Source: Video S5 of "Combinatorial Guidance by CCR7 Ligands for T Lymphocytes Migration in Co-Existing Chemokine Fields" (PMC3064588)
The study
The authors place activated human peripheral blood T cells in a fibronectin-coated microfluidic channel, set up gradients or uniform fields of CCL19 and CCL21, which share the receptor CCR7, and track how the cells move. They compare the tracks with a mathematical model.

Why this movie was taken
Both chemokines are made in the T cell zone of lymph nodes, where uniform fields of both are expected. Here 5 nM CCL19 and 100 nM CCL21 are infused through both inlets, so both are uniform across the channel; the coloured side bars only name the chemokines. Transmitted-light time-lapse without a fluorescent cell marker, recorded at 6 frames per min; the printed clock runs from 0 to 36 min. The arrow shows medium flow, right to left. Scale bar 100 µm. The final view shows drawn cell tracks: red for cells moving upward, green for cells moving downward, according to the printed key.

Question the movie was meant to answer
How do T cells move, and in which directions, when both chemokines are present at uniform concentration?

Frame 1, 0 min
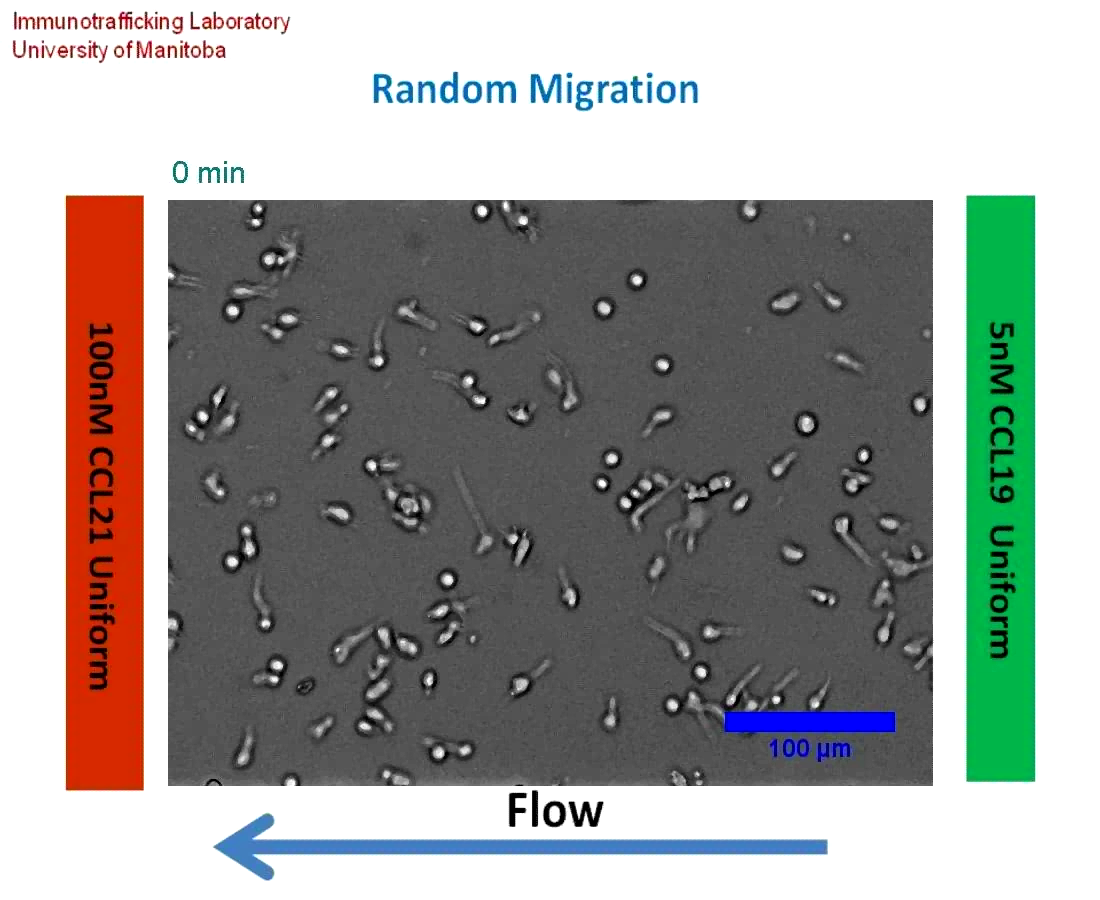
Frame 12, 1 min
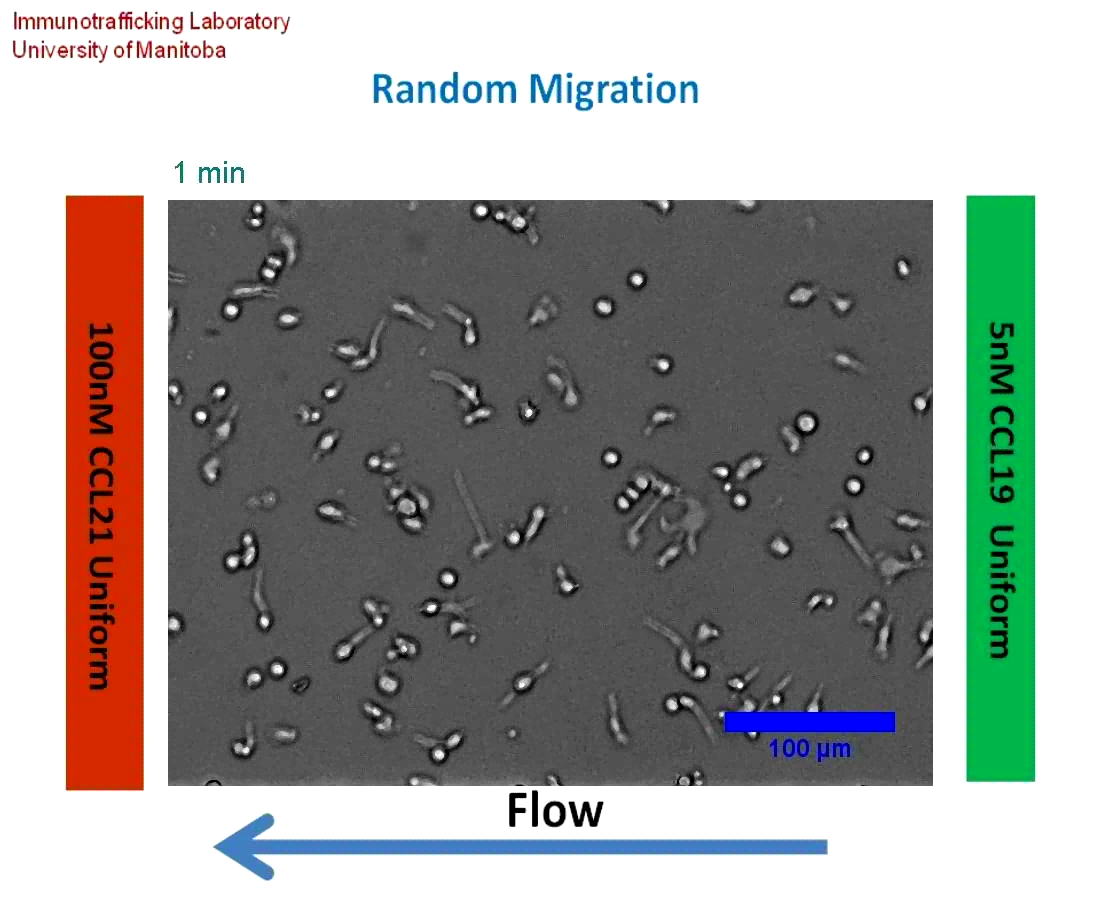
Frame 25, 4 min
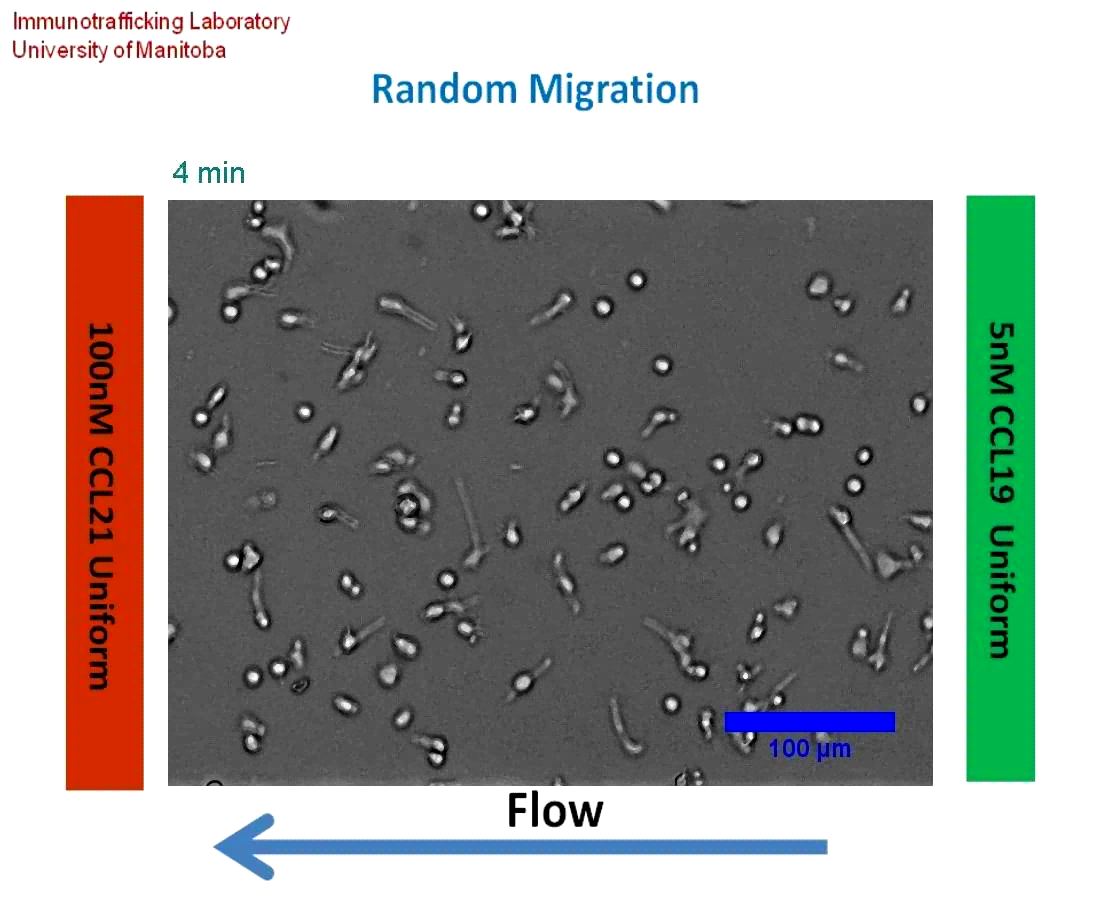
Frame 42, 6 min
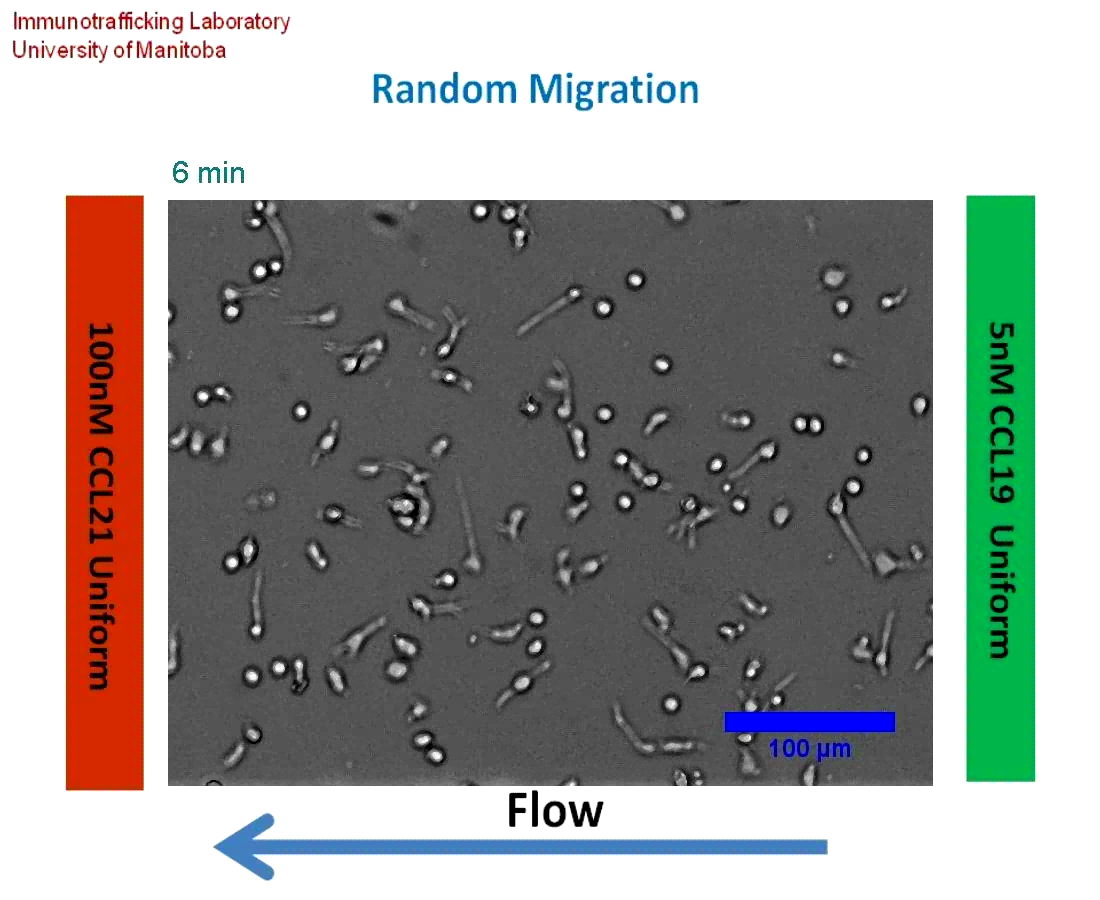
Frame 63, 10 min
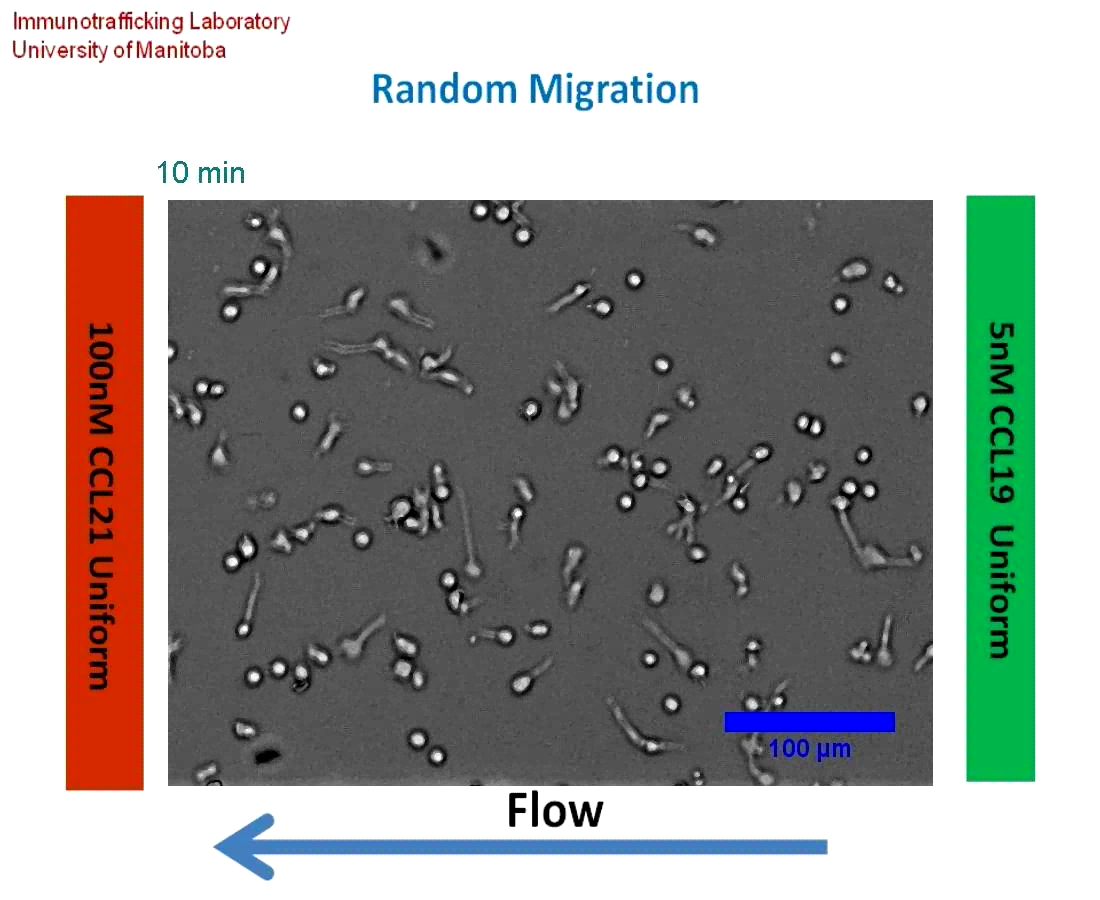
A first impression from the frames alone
Half-hour tether followed by a late, slow escape. Seen: the strand keeps nearly the same length, angle and end points from the start to about 30 min, although another cell touches its free tip and leaves. From about 30 to 32 min the body moves past the round neighbour, which stays put, and spreads upstream. By 34-35 min the far strand tip also seems to shift several micrometres the same way, so the whole cell may be starting to migrate. Known: T cell crawling needs rear integrin release. Inference: the cell may have been locked by balanced adhesion at both ends, and one end slowly gave way without any change in ligand. This goes beyond the notes, which treat the strand as simply still bound.

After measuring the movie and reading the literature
Stuck T cell finally drags its tail free
One T cell held by a long tail for about half an hour began, near the end of the film, to crawl past a nearly motionless neighbour with its tail tip sliding along behind it; why it was released is unknown.

What cannot be tested here comes first: the movie has no adhesion, actin or force signal, so why this cell was held and released is inference. What can be seen is clear, for one cell.

A T cell in the lower right of Video S5 is anchored by a long tail. Until about 29 min its tail tip stays at one spot, with robust scatter of about half a micrometre. The cell is not frozen: the bent strand straightens as the body moves about 5 µm in the first minutes, and between roughly frames 16 and 50 another T cell climbs on beside the body, slides along the strand to its tip and leaves. A second cell brushes the tip near frame 124. Neither frees it.

Near 30.5 min the cell begins to move right, against the printed flow. The body ends 18.5 µm away (3.3 µm/min) and the tail tip about 11.6 µm away. Consecutive frames show one continuous cell spreading over the upper side of the round neighbour; no second cell arrives. The neighbour's net shift is under half a micrometre and late field drift is under half a pixel. The first reader saw the tip move, but placed it too late and judged it too small.

Onset order is unresolved: the tip crosses its limit at frame 181-187 and the body at 183. After that the body outruns the tip (about 4.3 against 1.6 µm at frame 185), with no recoil, so the tail is stretched and dragged. I infer that renewed crawling pulled a stuck rear loose. Rear loosening first, as the reader proposed, is not excluded; nor is blocking by the neighbour. Balanced adhesion at both ends is not shown.

Of five strand cells examined in S5, only this one shows the full sequence. Another drifts slowly with its tip and then shortens on contact, one retracts into a round cell, one drifts, one persists. Held strand cells also occur in the two other movies I followed, uniform CCL21 and CCL21 gradient, so tethering is not peculiar to the double-uniform field.

The passages read and Figure 4 report direction, speed and tracks of selected migrating cells, not this. Rear-release failure with elongation is known in calpain-inhibited T cells, and effector T cells are more VLA-4 adhesive at the rear. This is one real new instance of a familiar behaviour. Labelled integrin in many strand cells, scoring which end moves first, would decide the cause.

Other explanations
1. Balanced lock at both ends, rear adhesion weakening first (about 20%). For: a steady straight strand; tip onset may be 1-2 frames before the body. Against: no recoil or shortening; the body soon outruns the tip.
2. The neighbour blocked the body and the escape is steering around it (about 10%). For: the body lies against the round cell for much of the hold and leaves over its upper side. Against: at frames 160-168 there is a small gap and the body still does not advance. Not excluded with one cell.
3. Flow pushed the cell (about 2%). Against: printed flow is right to left; escape is left to right.
4. A separate cell crawled onto the strand (about 2%). Against: none arrives in frames 174-196, whereas the real visit at frames 16-45 is obvious.
5. Stage drift or focus (<1%). Against: a check and the control round cell.

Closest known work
Nearest: PMC2994845 (opened), calpain 2 and LFA-1: T cells that fail to detach rear adhesions elongate with the trailing edge attached while the front moves on, and extend until adhesions rupture. Same: a cell elongated by a stuck rear and later freed. Differs: ICAM-1, inhibitor-induced. Left as new: only one spontaneous case on fibronectin with a hold of about 30 min and a sliding tip.
PMC8058417 (opened): effector human T cells have higher VLA-4 adhesiveness at the rear and LFA-1 at the front. Same: a reason for a sticky rear on a VLA-4 ligand (that fibronectin is one is established knowledge). Differs: bead assays on VCAM-1 and ICAM-1.
PMC3428288 (opened by search terms): migrating activated human T cells on ICAM-1; no matching event in the passages read.
PMC3808352, PMC9630475, PMC10431918 (abstract openings only): neutrophil uropod retraction or detachment.

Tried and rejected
Two automatic tip finders broke on gaps in the faint strand; a check still had dropouts and gave a late onset (frame 202); the time-filtered version agrees with the raw kymograph. Skeleton length in a check fragmented; the horizontal lead in a check was contaminated by the neighbour. The kymograph line for strand cell B partly missed the strand, so its persistence rests on the montage. Duplicated frames and drift rejected. A second cell making the foot rejected. My earlier wording that the body moves first was withdrawn: the onsets overlap.

